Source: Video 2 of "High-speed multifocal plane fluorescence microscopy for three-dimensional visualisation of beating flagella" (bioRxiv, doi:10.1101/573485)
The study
The author splits the light path to image four focal planes at once on one camera, and uses this to follow flagellum beating in 3D in swimming Trypanosoma brucei and Leishmania mexicana.

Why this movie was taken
It examines tumbling, a rapid reorientation of the cell. Live procyclic-form T. brucei (SmOxP9 line) in growth medium at 28°C are stained with FM 4-64FX, a fluorescent dye that labels the membrane of the cell and flagellum. The flagellum is attached along the side of the cell body for most of its length. Cells were filmed near the coverslip at the bottom of the chamber, where tumbling cells settle. Four panels show separate fields: three grouped as A, one as B. Colour gives focal depth, not different markers: red 0.00, green 2.72, cyan 4.03, blue 5.57 µm. Scale bar 5 µm. Captured at 200 Hz (5 ms per camera frame); no clock is printed, many movie frames are repeats, and playback speed is not stated.

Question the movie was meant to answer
How do the flagellum and cell body move during tumbling, where do flagellar bends start, and which way do they travel?

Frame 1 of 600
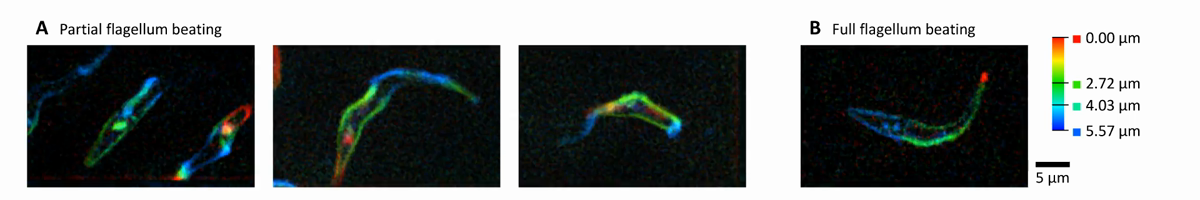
These are procyclic *Trypanosoma brucei*, each driven by a single flagellum. The flagellum leaves a pocket near the posterior end and runs attached along the body, with a free tip at the anterior. Dyneins slide the microtubule doublets of its axoneme to make bends, which the attachment passes on to a body stiffened by a microtubule corset. In other work, forward swimming comes from waves that travel tip to base, pulling the cell flagellum-first, while a switch to asymmetric base-to-tip waves starts tumbling and reorients the cell (PMC9536576). The experiment asks which bends accompany tumbling, where they start and which way they run.

FM 4-64FX outlines the body and flagellar membranes, and the depth coding shows that these cells are already bent in three dimensions. In the first cell in A, the body lies mostly at about 2.7–4 µm while its forked, probably anterior, end reaches about 5.6 µm; the bright internal patch is probably dye in the flagellar pocket or endosomes. The second and third cells in A are sharply arched. The cell in B forms one smooth curve across nearly the whole depth range, from about 5.6 µm at its broad end to 0 µm at its thin tip. A single frame gives posture only, so neither bend direction nor tumbling can be judged yet.

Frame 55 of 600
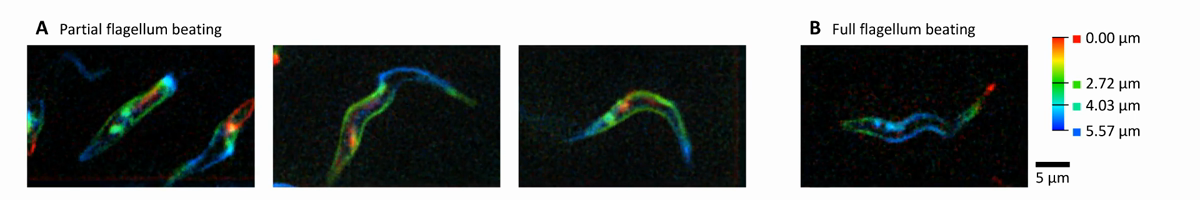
The cell in B bends along most of its length, and its bends travel base to tip, the direction linked to reorientation in other work. Its single broad curve gives way to a tighter S-wave. The trough in mid-body shifts toward the thin, presumably flagellar, tip, while a new crest forms behind it and follows. The posterior end barely moves, so this is a wave running along the cell rather than drift. Dynein activity is probably starting proximally, and the attached axoneme passes each bend to the body. The mid-body goes from about 2.7–4 µm to about 5.6 µm while the posterior end reads shallower, so the bending is three-dimensional.

In A, the first two bodies hold their shape while the distal flagellum beats: the first repeatedly extends and curls at its anterior end, and the second bends its distal portion beyond a fixed curve. Both bodies also turn by roughly 10° in the same sense, so a beat confined to the distal flagellum already comes with reorientation, probably by pushing sideways on the front of a stiff body. The third stays arched, with movement mainly at its ends. Their proximal flagellum may be locked in a static bend, but wave direction is not resolved there.

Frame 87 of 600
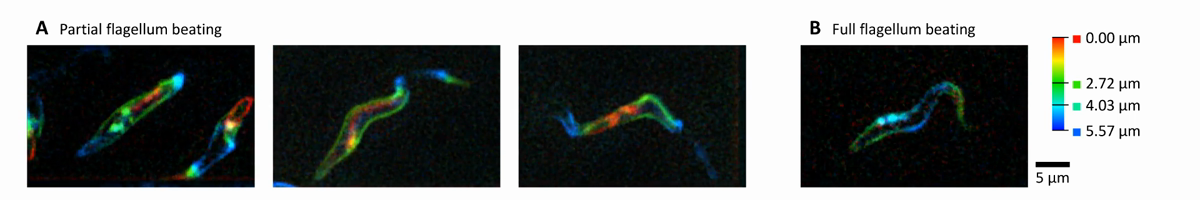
The same base-to-tip wave in cell B runs out toward the flagellar tip and gains amplitude. The mid-body crest moves into the narrower anterior half and grows into a steep arch, while the trough ahead of it slides distally until the front of the cell hooks sharply. The thinning body probably resists bending less there, so the same dynein-driven sliding may produce more curvature. The posterior body swings by roughly 40°, so the cell tilts as the wave grows. The distal part first reads shallow, then about 2.7 µm, and becomes too faint to show how the trough ends.

In A, the first two bodies still hold their shape, and the second keeps turning, by about another 10°. The first cell's free flagellum briefly extends, then is retracted or tilted again, and the second's steepens into a step where it leaves the body; the gap there is probably flagellum out of focal range. The third cell's arch becomes angular. Its long thin end stretches out beyond a gap past 5.6 µm, as a free flagellum would, while a bright internal patch lies toward the opposite, tapered end. That suggests the thin end is anterior. A separate strand hooks beside the tapered end. Wave direction is not yet resolved.

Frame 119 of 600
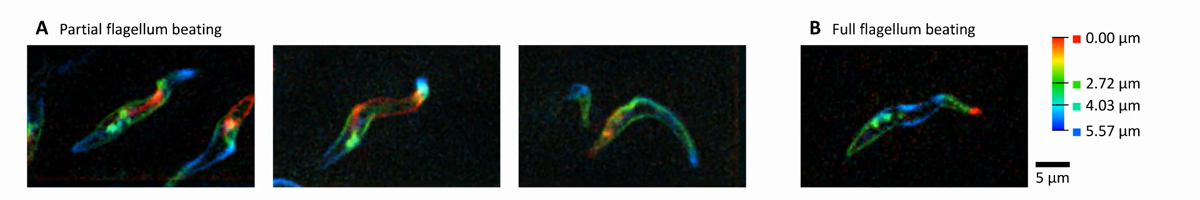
The first cell in A beats only its distal flagellum: the tip extends, curls back and extends again beyond an almost unchanged body, so bending there is cyclic but does not visibly enter the attached part.

The second cell keeps its stepped shape but pitches in depth and turns about 10° further. Its anterior body goes from about 2.7 µm to near 0 µm as its posterior end shifts toward 5.6 µm, while the flagellum beyond the step fades at the 5.6 µm limit, supporting an out-of-range path. The fixed bend probably redirects flagellar force, turning the body as a fairly rigid unit.

The third cell opens from an angular shape into a broad arch, and its tapered, posterior end reaches 0 µm while its long thin end curves down at about 4–5.6 µm. The hooked strand swings clear of the tapered end; a faint 0 µm line runs from it toward the body near the bright patch. It could be a second flagellum of this cell or a neighbour's flagellum touching it.

In B, the distal hook swings outward and its tip reaches 0 µm. The crest barely advances, so its flattening may be bend relaxation or rotation into depth; no new proximal bend is clear.

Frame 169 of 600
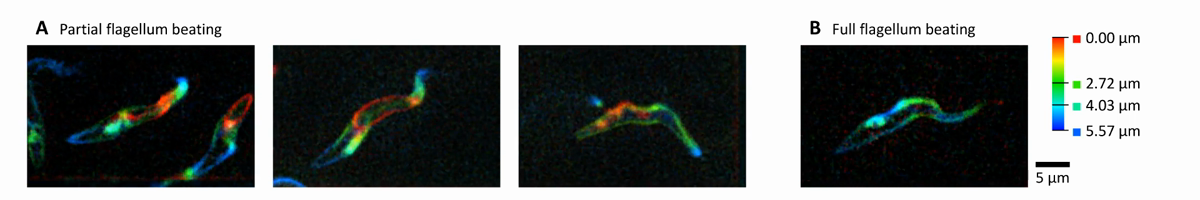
Cell B starts a new cycle of whole-body bending. The distal hook sharpens and the body smooths into one broad arch, then the front swings outward and a mid-body crest reappears with a trough ahead of it. The posterior end first shallows, then deepens to about 4–5.6 µm as the crest shallows toward 2.7 µm, so bending or rolling through depth is part of the beat. A fresh proximal bend probably replaces the old distal one, but the broad arch blurs the handover, so this interval alone does not prove base-to-tip travel.

The first cell in A completes about two cycles of distal beating. Its steep, bright segment repeatedly re-forms near the body and moves outward, suggesting base-to-tip waves confined to the distal flagellum. The second cell's flagellum extends once and steepens again; its body stops pitching but still turns by about 10°.

The third cell's arch flattens, then kinks, while its anterior flagellum extends thinly beyond 5.6 µm and retracts. The hooked strand beside the posterior end is joined by a faint 0 µm thread to the side of the body, just ahead of the bright patch. A contact so near the pocket would fit a second flagellum, but a neighbour's flagellum stuck there would look the same.

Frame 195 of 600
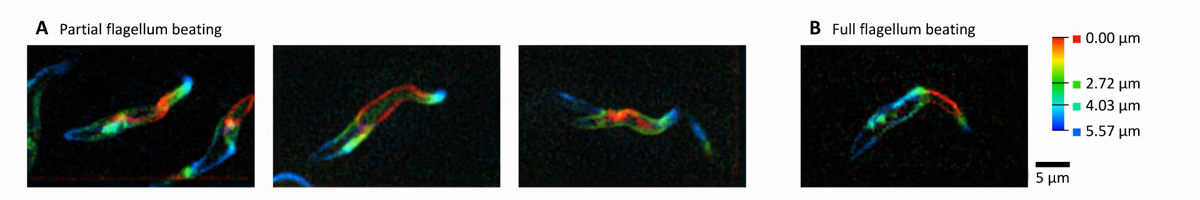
The wave in cell B again runs base to tip, strengthening the handover I left open. The trough ahead of the mid-body crest steepens, moves into the flagellar end and is lost at the tip, leaving the crest as a single angled arch. The distal part shifts from deeper planes to 0 µm while the posterior body swings about 35° steeper, so this bend visibly reorients the cell, probably by levering the body through the attached flagellum.

The third cell in A shows a similar bend on its thin anterior end. Its crest moves outward, deepens past 5.6 µm and leaves a gap, while a trough forms behind it, so this wave too runs base to tip. The strand at the opposite end stretches out but still meets the body near the bright patch.

The first cell completes one more distal extend-and-curl cycle with its attached part nearly unchanged. The second cell does more than beat distally: as its flagellum swings from a steep step outward, the fixed step in its body opens into a rounded arch over the anterior half, and the posterior half turns by about 10°. Bending has therefore begun to enter its attached part.

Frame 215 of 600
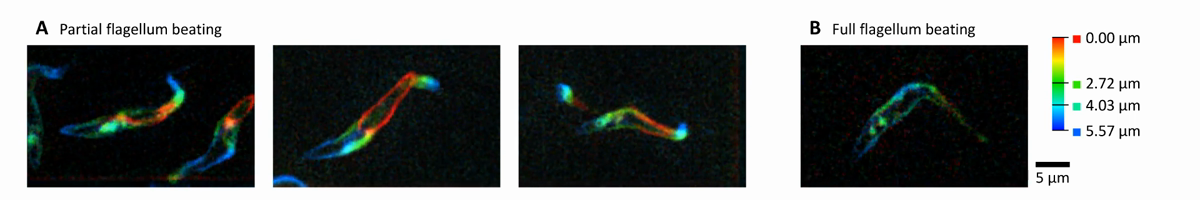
The second cell in A now clearly bends its anterior body as well as its flagellum. The rounded arch shifts to the front of the body and sharpens into an angled shoulder, while the body behind straightens and narrows in view. The shallow trough ahead is lost as the tip tilts over. This suggests a short base-to-tip bend. The posterior half keeps its shape but turns by a few more degrees, continuing the slow rotation that has run since the start.

The first cell runs through most of another distal cycle: its tip extends, then curls as the steep segment moves outward, with little change in the shape of the attached part.

In the third cell, the flagellar segment beyond the gap fades past 5.6 µm while a trough deepens behind, so the wave is leaving its anterior end. The strand near the posterior end also compacts into a bright hook, reaching 5.6 µm beside a 0 µm stretch; it moves independently of the cell's own anterior flagellum.

Cell B's distal flagellum swings outward and straightens, then shifts from 0 toward 2.7 µm and fades. Its arch rounds without a clear new proximal bend, probably a pause between bends or rotation.

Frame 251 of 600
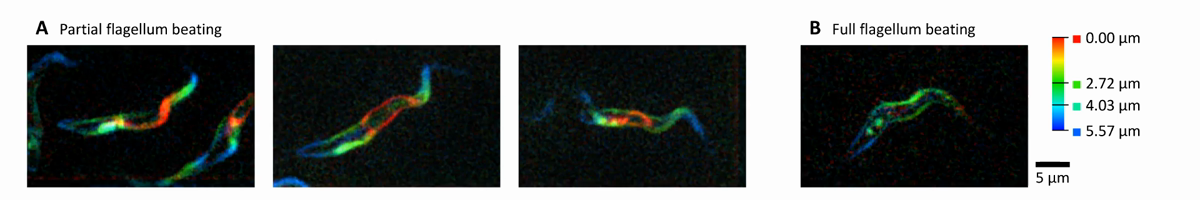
The third cell in A builds an S-wave in its anterior flagellum. The compact hook there unfolds, then a crest forms behind it and edges outward while a trough deepens next to the body, so bends run base to tip. The mid-body arch flattens meanwhile, and the cell levels out. The bright patch, probably flagellar pocket or endosomes, lies near the opposite end, which supports calling the waving end anterior. The strand at that posterior end fades past 5.6 µm and its origin stays unresolved.

The second cell's anterior shoulder moves outward into its flagellum and a trough follows behind it, supporting base-to-tip travel. The bending front rises from near 0 to about 2.7–5.6 µm, but the posterior half barely moves. The first cell repeats its distal cycle: one steep bend runs out and another re-forms near the body.

In cell B, the posterior body develops a shoulder and shallow dip behind the advancing crest, while the distal part swings toward 0 µm. This is probably a new proximal bend, ending the pause, although rolling could contribute.

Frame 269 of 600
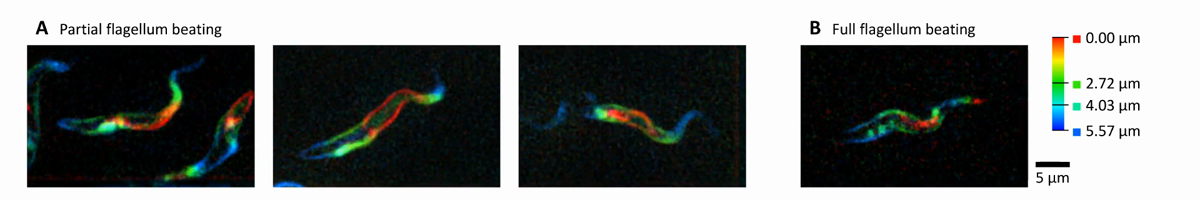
Cell B confirms the new proximal bend: its posterior shoulder rounds into a crest, and the shallow dip ahead of it deepens into a mid-body trough that advances toward the flagellum. The older crest ahead flattens as the distal flagellum swings outward. This ordered replacement makes rolling alone unlikely and supports repeated base-to-tip waves. The trough's floor reaches 0 µm while the flagellum just beyond climbs to about 5.6 µm and returns to 0 µm at its tip, so the bend is strongly non-planar. The posterior end also levels, by about 30°, probably as the body counter-rotates against the bend.

In A, the first cell re-forms a steep distal segment beyond an unchanged body. In the second cell a rounded crest re-forms over the anterior body and the trough ahead of it moves into the flagellum, whose tip curls out of view near 5.6 µm; the posterior half stays still. The third cell's trough deepens and moves outward along its flagellum, tilting the anterior body down. The strand near its posterior end briefly appears joined to the body.

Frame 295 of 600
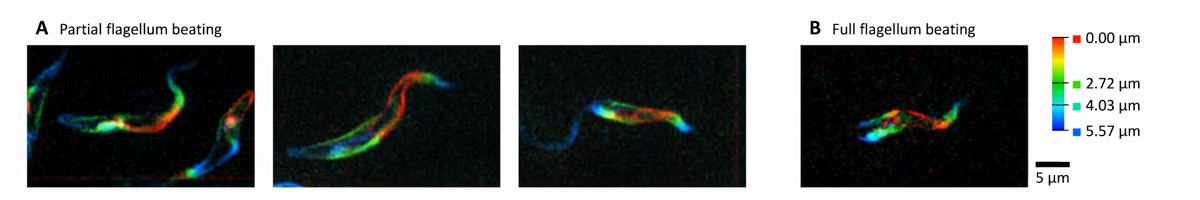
The second cell in A now sends a larger base-to-tip bend through its body. The anterior crest moves into the flagellum, the bend ahead of it runs off the end as the tip swings over, and the body behind curves into a trough. The posterior part levels and shifts slightly backward, so its half is no longer still; the bend probably pushes back through the attachment.

Cell B's trough continues outward to the flagellum's base-side corner, sharpens there at 0 µm, then opens as the tip swings out toward 5.6 µm. The crest behind barely advances but shallows from about 2.7 to 0 µm, suggesting roll or out-of-plane bending.

The first cell completes another distal extend-and-steepen cycle; the moving segment dips toward 0 µm and returns to about 2.7 µm, so this confined beat is also three-dimensional.

The third cell's trough runs off its anterior end and its body straightens. The strand at the posterior end swings round until it almost meets the body there, so it is either a second flagellum of this cell or another cell's flagellum in contact with it.

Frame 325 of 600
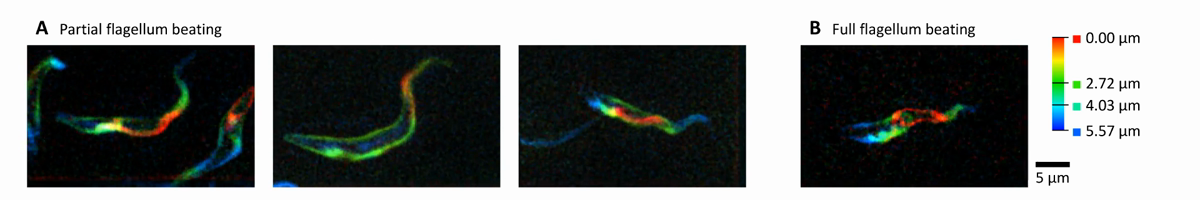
The distal-only beat of the first cell in A again starts near where its flagellum leaves the anterior body. As the older bend runs off the tip, a kink forms there, steepens and moves outward, restoring the starting posture within the interval while the attached part stays still. This supports a base-to-tip wave that starts beyond a static proximal flagellum.

In the second cell, the crest moves outward and opens, so the tip swings up, while the body trough deepens and advances to the anterior body. The posterior half turns by about 14° and most of the body outline settles near 2.7 µm, probably as the bend levers the cell round and flatter in depth.

The third cell forms a crest behind its short anterior hook; this moves outward as a trough follows. The strand on the posterior side uncurls and straightens, its near end now meeting the body beside the bright patch, so it beats independently of the cell's own flagellum.

In cell B, the distal trough shallows and the mid-body arch broadens. With no clear new proximal bend, this is probably another pause, though roll could contribute.

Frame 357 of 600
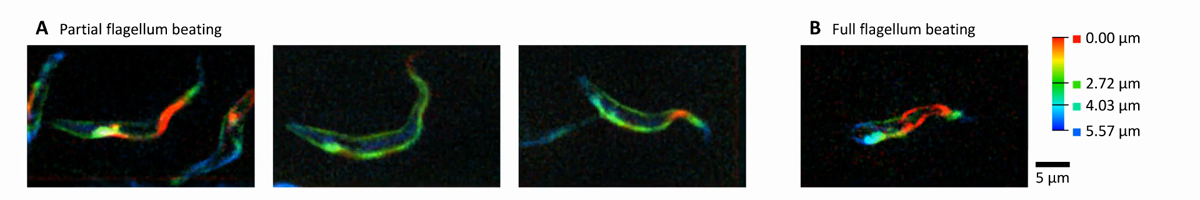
Bends travel base to tip in all the cells where I can track them, and they differ in how far down the flagellum they start. This fits the movie's own grouping of partial (A) and full (B) beating. The first cell in A gives the cleanest cycle. A bend leaves the corner at its anterior body and runs off the tip, an opposite bend forms behind it, and the flagellum regains an earlier posture about 27 movie frames later. The attached part stays nearly still, so dynein-driven bending probably cycles beyond a statically curved region.

The second cell bends more slowly: its body trough shifts forward while the flagellar tip swings inward. Its posterior half has now turned by about 95° since the start, at a fairly steady rate, so this is a full change of heading.

The third cell's trough runs off its thin anterior end as a crest forms behind it, and the body curves upward from 0 toward 2.7 µm, swinging its posterior end up. The opposite strand meets the body's side near the bright patch, ahead of the pointed posterior end.

In B the crest advances to the front, the trough ahead is lost, and the body behind straightens, ending the pause.

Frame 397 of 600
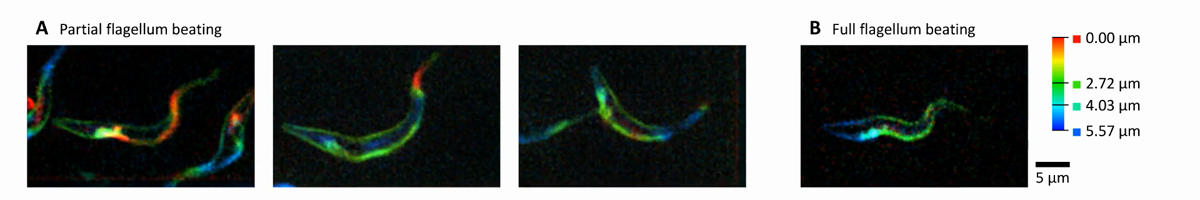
Cell B starts another full-length wave. A shoulder rises in its posterior body, and the trough ahead deepens toward the flagellar end as the older crest becomes steep. Distal body that read 0 µm moves to about 2.7 µm while the cell lengthens in view, so it is probably unfolding from depth; posterior-directed thrust could add to this.

The first cell in A regains its starting posture after about 27–30 movie frames, close to the period before, and begins another cycle. Its attached part stays nearly still, so the distal axoneme probably oscillates steadily without a proximal bend to trigger each beat.

The second cell's flagellar tip flips outward quickly, then a kink sharpens more slowly where the flagellum leaves the body. Its slow rotation has stopped.

The third cell's crest runs off its anterior flagellum, which dips past 5.6 µm and swings up as the posterior body turns by about 25°. The strand joined near its posterior end barely moves, so it shows no active beating here.

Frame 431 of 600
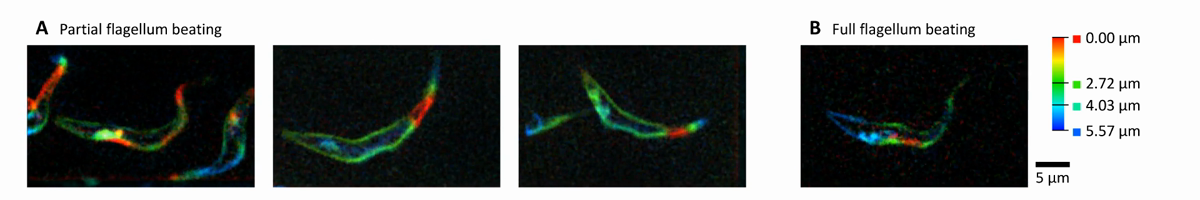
Cell B's wave now runs into the flagellum. The older crest passes off the tip, and the trough behind it advances to the front of the body, hooks the flagellum sharply, then opens as the tip swings outward. The mid-body behind reaches 0 µm and flattens while the posterior end tilts, so the attached axoneme is probably turning the whole body through depth.

The second cell sends out a depth wave. As the 0 µm stretch runs off its flagellar tip, another forms at the anterior body and edges outward, while the rear half changes little. This suggests that bends start within the anterior body there.

The third cell's anterior end extends, then shortens as its front dips to 0 µm and that stretch moves outward. The strand on its posterior side now ends in a broader, two-edged outline. That could be another cell's body, or a flagellum turning steeply out of the focal range.

The first cell completes another cycle in about 27–30 movie frames, its attached part still nearly static.

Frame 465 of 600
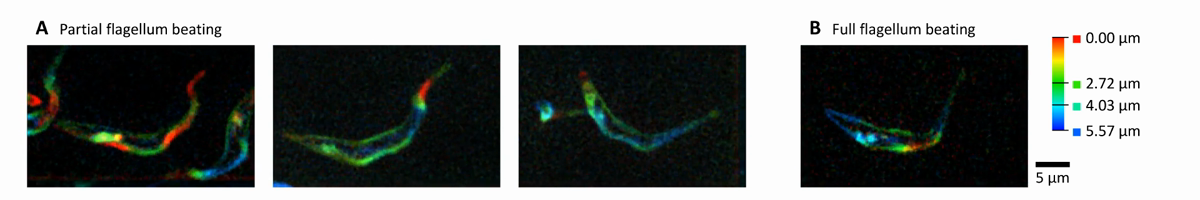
The first cell in A shows its confined beat as a depth wave travelling base to tip. A 0 µm stretch forms where the flagellum leaves the anterior body, lengthens as the flagellum extends, then moves outward as the bend steepens. A new one appears behind it before it leaves the tip, about 28 movie frames later. The 0 µm stretch beside the bright patch stays fixed, which supports a static attached region while dyneins cycle distally.

In the second cell, the 0 µm stretch moves slowly outward and shortens; a kink sharpens behind it, between the anterior body and the flagellum, with little posterior movement.

The third cell's 0 µm stretch runs off its anterior end, leaving a long flagellum at about 4–5.6 µm. The strand joined near its posterior end changes depth, but its owner stays unclear.

Cell B swings its flagellum outward, then steepens it again as the distal part deepens toward 5.6 µm. The posterior half barely moves and no new proximal bend appears, yet the cell is not resting: its 0 µm stretch creeps forward along the body by about 1.5 µm, so a slow bend is probably travelling base to tip mainly in depth.

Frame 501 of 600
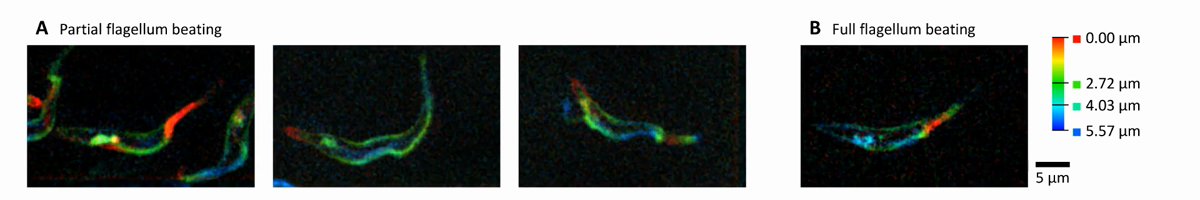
Cell B's slow depth wave goes on travelling base to tip. Its 0 µm stretch leaves the mid-body and moves into the flagellum's base, about 2.5 µm further on, while the body behind shifts toward 4 µm. The steep flagellar corner opens and the posterior end levels, unfolding the cell into a shallow arch. A steady advance of this kind fits an out-of-plane bend, although roll could contribute.

The third cell sends a clear trough along its anterior end: it moves outward, dips from about 4 to 0 µm and flattens near the tip as a crest follows behind. The object on the opposite strand closes on the body, so its ownership stays unresolved.

In the second cell, the 0 µm stretch runs off the tip and the flagellum straightens upright. A small kink appears in the anterior body and the posterior end reaches 0 µm, probably from the body rocking against the bend.

The first cell repeats its distal cycle at nearly the same pace, its attached part still nearly static.

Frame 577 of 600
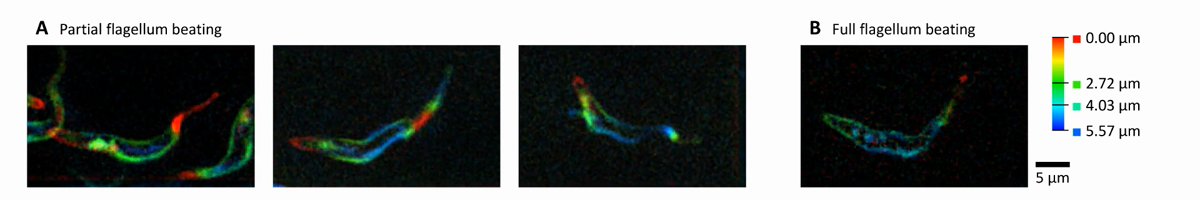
The four cells now differ in beat rate as well as in where their bends start. The first cell in A again sends a 0 µm stretch from the corner at its anterior body out to the tip. Matching postures now recur after about 33 movie frames, somewhat slower than before, so this distal oscillation varies between cycles. Its attached part keeps its static curve but changes depth as a unit: the stretch beside the bright patch leaves 0 µm for about 2.7 µm while the posterior end reaches 0 µm, so the stiff body is probably rolling or pitching.

The second and third cells cycle more slowly, at about 63 movie frames. In the second, a 0 µm stretch leaves the anterior body, runs off the flagellum and is replaced by another at the anterior body. The third cell's flagellum dips past 5.6 µm, swings out, and dips again as a trough runs outward. Their rear halves barely change.

Cell B completes its depth wave: the 0 µm stretch reaches the tip, the front bends steeply and the flagellum swings upright. The posterior body tilts and widens in view, probably rolling as the bend levers it around.

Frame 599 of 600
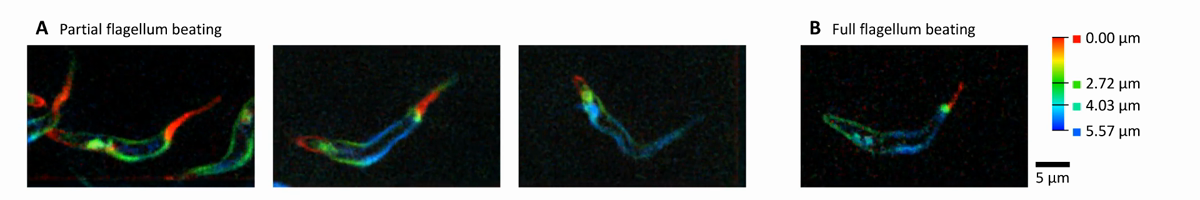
The first cell in A completes another beat confined to its distal flagellum, and the order is clear. The old 0 µm stretch moves outward and shortens while the flagellum beyond it fades. A new one then appears where the flagellum leaves the anterior body, spreads quickly along it and steepens again at its base. The 22 frames here are shorter than a full cycle: the final posture precedes the starting one in the beat, so a period near 30 frames still fits.

The third cell swings fastest: its distal hook, cut off by a stretch beyond 5.6 µm, flips outward, the gap closes, and a straight flagellum at about 4–5.6 µm meets the body in a sharp trough. The bend has probably run off the tip.

The second cell's 0 µm stretch creeps outward over a nearly still rear half. In B, the mid-body deepens toward 5.6 µm as the distal flagellum settles at 0 µm, sharpening the depth step between them; direction is unclear. Overall, tumbling here accompanies base-to-tip bends starting at different positions, but movement alone cannot show what sets them.

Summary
Each procyclic *T. brucei* cell is driven by one flagellum, whose axonemal dyneins make bends that the lateral attachment passes to the microtubule-stiffened body. With no clock given, times are movie frames. No two consecutive frames are identical, so if each is one 5 ms exposure, the movie lasts about 3 s.

In B, bends cross most of the cell: a trough moves toward the flagellar tip by frame 55, steepens by 87, and is replaced by new posterior bends around 251–269 and 397. Stalls (around 215 and 295–345) separate some of them. From about 410 to 580 a bend travels slowly base to tip mainly in depth.

In A, the first cell's attached region becomes almost static while its distal flagellum beats throughout, repeating about every 24–34 frames. The second cell beats mainly distally until about 169; by 195–295 its bends also involve the anterior body. The third sends bends along its thin anterior end; a strand meeting its body near the pocket may be a second flagellum or a neighbour's.

The cells visibly reorient. The second cell's posterior half turns about 95° by 357 and then stops, and the first cell's body about 50° by 251. B's posterior body swings roughly 80° one way by 215 and back by 465.

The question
The movie largely answers it. In all four cells, trackable bends run base to tip. Cell B shows this best: a trough moves distally with a new crest behind it (1–55), and a posterior shoulder becomes a crest that replaces the older one (251–269). Bends can therefore start in the posterior body. In A they start farther forward: where the flagellum leaves the anterior body in the first cell (325–357, 599), and within the anterior body in the second (251–295, 431). The body bends along its length in B and rocks to and fro, but moves more like a rigid lever in A, where it turns mainly one way. No forward-swimming cell is shown for comparison, so the switch into tumbling is not seen.

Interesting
1. The first cell's distal flagellum beats without visible proximal bends, with recurrence drifting from about 24 to 34 frames. If frames are 5 ms apart, that is about 6–8 beats per second, close to the roughly 5 Hz base-to-tip beat of *Leishmania* and far below its 20–25 Hz tip-to-base beat (PMC7595685). The distal axoneme may oscillate on its own. I am fairly sure of the pattern, less of the cause, because small proximal motion could be missed. Tracing curvature along the axoneme in the original data would test this.

2. The second cell's bends involve more of its body after about 195, so the starting point may not be fixed within a cell. Confidence is moderate, as pitching could hide earlier body bends. Longer recordings with an axonemal marker could test whether body curvature, surface contact or local dynein regulation sets the site.

3. Bends also travel as depth changes, clearest in the first cell (465) and B (410–580). Non-planar beating could help turn the cell. I am confident that depth changes, but rolling could mimic a wave. Reconstructing the 3D centreline and tracking the attachment line would separate twist from roll.

